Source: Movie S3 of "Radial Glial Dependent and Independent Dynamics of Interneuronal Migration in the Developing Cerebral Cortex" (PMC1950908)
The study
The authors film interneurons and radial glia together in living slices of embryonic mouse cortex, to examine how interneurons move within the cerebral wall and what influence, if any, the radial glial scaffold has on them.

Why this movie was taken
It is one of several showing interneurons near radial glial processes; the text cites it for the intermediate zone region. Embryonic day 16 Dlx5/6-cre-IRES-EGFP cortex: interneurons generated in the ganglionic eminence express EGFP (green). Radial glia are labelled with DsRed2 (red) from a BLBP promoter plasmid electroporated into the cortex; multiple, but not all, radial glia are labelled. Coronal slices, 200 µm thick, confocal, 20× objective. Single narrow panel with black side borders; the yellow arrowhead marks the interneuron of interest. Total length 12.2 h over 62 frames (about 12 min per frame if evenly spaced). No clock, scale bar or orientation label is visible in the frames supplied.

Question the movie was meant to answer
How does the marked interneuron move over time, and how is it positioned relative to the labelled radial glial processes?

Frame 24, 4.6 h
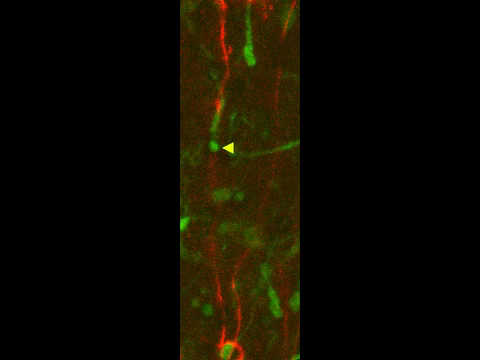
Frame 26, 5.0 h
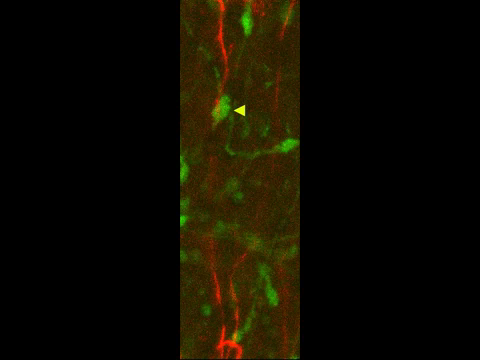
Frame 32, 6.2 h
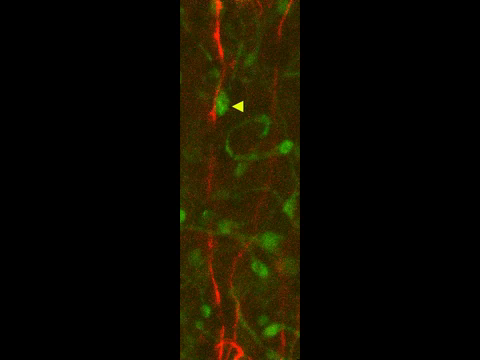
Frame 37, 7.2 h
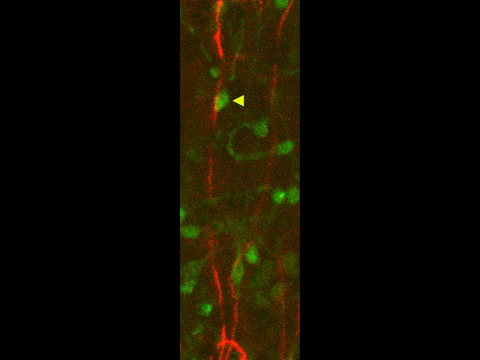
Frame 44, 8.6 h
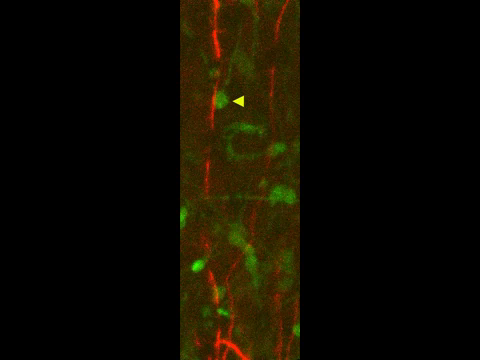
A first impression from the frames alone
A small, changeable DsRed2 side twig on the glial fibre lies near the interneuron's later exit path. Seen: from about 4.4 h a small DsRed2 protrusion stands off the fibre on the side where the second interneuron passes. It looks like a detached spot, a sideways twig or a short stub in later frames (clear at 5.8 and 6.2 h, stub at 8.6 to 9.0 h). Its tip lies close to the thin EGFP process that the marked cell follows at 9.0 h. The notes treat the glial fibre as a passive shaft. Inference: lateral glial protrusions might sample or contact passing interneurons and offer an exit from the fibre. It is near the resolution limit and could be another DsRed2 process.

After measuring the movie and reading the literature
Glial fibre shows short-lived side twigs near interneurons
One labelled radial glial fibre showed five brief side twigs over about five hours, one of which overlapped a thin interneuron process in the image, but the marked interneuron left more than an hour after that twig had gone, so there is no evidence that a twig offered the way off.

First, what could not be shown. There is no z-stack, so neither contact nor outgrowth can be proved, and one test came out partly against outgrowth: the fibre dims at the base of the second twig while that twig lengthens.

The movie follows an interneuron climbing a DsRed2-labelled radial glial fibre. The first reader saw a small red twig and proposed that it samples passing neurons and offers an exit. The red channel shows five brief episodes on this fibre, four on the right and one on the left, all between frames 20 and 48. The first (A) buds, forms a knob, opens into a Y and fades within about 1.5 h, while the fibre beside it keeps its brightness. The second (B) appears abruptly at frame 29, and its tip moves from 10 to 22 px off the fibre by frame 37. Its site had faint red earlier, so it could be an oblique branch drifting into focus. The last (D) is weak. Bleed-through does not explain A or B. Of three fibres traced in this movie, only this one shows runs of events.

The exit idea has none of the five episodes in its favour. A green leading process already left the fibre to the upper right in frames 6-16, before any twig. The later process on that side was present before B and may belong to the second interneuron. The marked soma stayed by the fibre until frame 45 and left at 46, more than an hour after B vanished. D existed then, but far above the soma.

Does any twig meet an interneuron? B's tip lies on brighter green than all 110 matched control points in frames 34-36. A, C, D and the left spur show no such excess. So one of five overlaps a green process in projection. A appears as a second interneuron passes but does not visibly touch it.

In the paper's other movies, two of five opened show side protrusions by eye (S6, S4). S11 has none by the detector, S7 none clearly, and S5 was not scored.

The source paper does not discuss shaft twigs, though its Figure 2B shows A unlabelled; Figures 1, 3, 8 and S1 add nothing on the shaft. A later review states that basal processes show dynamic extensions along their length, and that excess branches in Memo1-deficient glia may divert migrating neurons. My inference is a small live example of known glial shaft dynamics. Cause and function are untested.

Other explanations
1. Pre-existing oblique branch, or another DsRed2 cell's process, coming into and out of the focal plane: about 0.28 overall, roughly even with outgrowth for B. For: fibre dimming at B's base, faint earlier red at B's site, B's tip lying detached from the fibre at frames 36-39. Against for A: steady fibre brightness next to it.
2. Twigs triggered or guided by interneurons: about 0.08. For: 1 of 5 episodes (B) overlaps green more than chance. Green at B's tip is at the 100th percentile of 110 control points at the same distance from the fibre for frames 34-36, and the 91st-95th at 32-33. Against: A's tip is at the 15th-63rd percentile, C at the 7th, the left spur at the 55th, D at the 37th-75th. The best frames of B were picked from many. A appears as the second interneuron passes, but its tip stays about 15-20 px from that soma's centre with no visible contact.
3. Noise, compression or bleed-through: below 0.02 for A and B, about 0.2 for D.

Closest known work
Nearest opened: PMC7822038, a review: basal processes display dynamic extensions along their entire length (citing Lu et al. 2015), and excess shaft branches in Memo1-deficient glia seem to be followed by migrating neurons (citing Nakagawa et al. 2019). Same: lateral shaft extensions, and branches diverting neurons. Differs: here live episodes are timed beside EGFP interneurons in unmutated cortex. Lu and Nakagawa were not opened.
PMC9974137 (passages opened): glial branches and endfeet in the marginal zone control interneuron number and organisation; endfeet in mutants, not shaft twigs.
PMC1950908, the source (opened): its Fig S1 shows an endfoot branch contacting an interneuron.
PMC8806189 and PMC8995095 (abstracts only): motile lateral processes of Muller glia; lateral protrusions of neuroepithelial endfeet in chick spinal cord.
Left as new: only the timing and turnover of a few twigs on one fibre, and one projected crossing with an interneuron process.

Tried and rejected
A single persistent twig from 4.4 to 9.0 h: rejected; the episodes differ in height and time.
The loose left-side threshold: not used, because the thick fibre and trace offset exceed it in most frames.
S7 detector hits at the asterisk rows and S6 hits at frames 17-18 (arrowhead): discarded as overlays.
Contact test with matched-distance control points: positive for B only, not for A, C, D or the left spur.
Depth test by fibre brightness at the base: supports A as outgrowth, leaves B undecided.
Automatic peak-finding of the green process jumps to neighbours in some frames, so the sheets in a check were used as well.
No micron values are given, because the figure scale bar could not be matched safely to the movie.

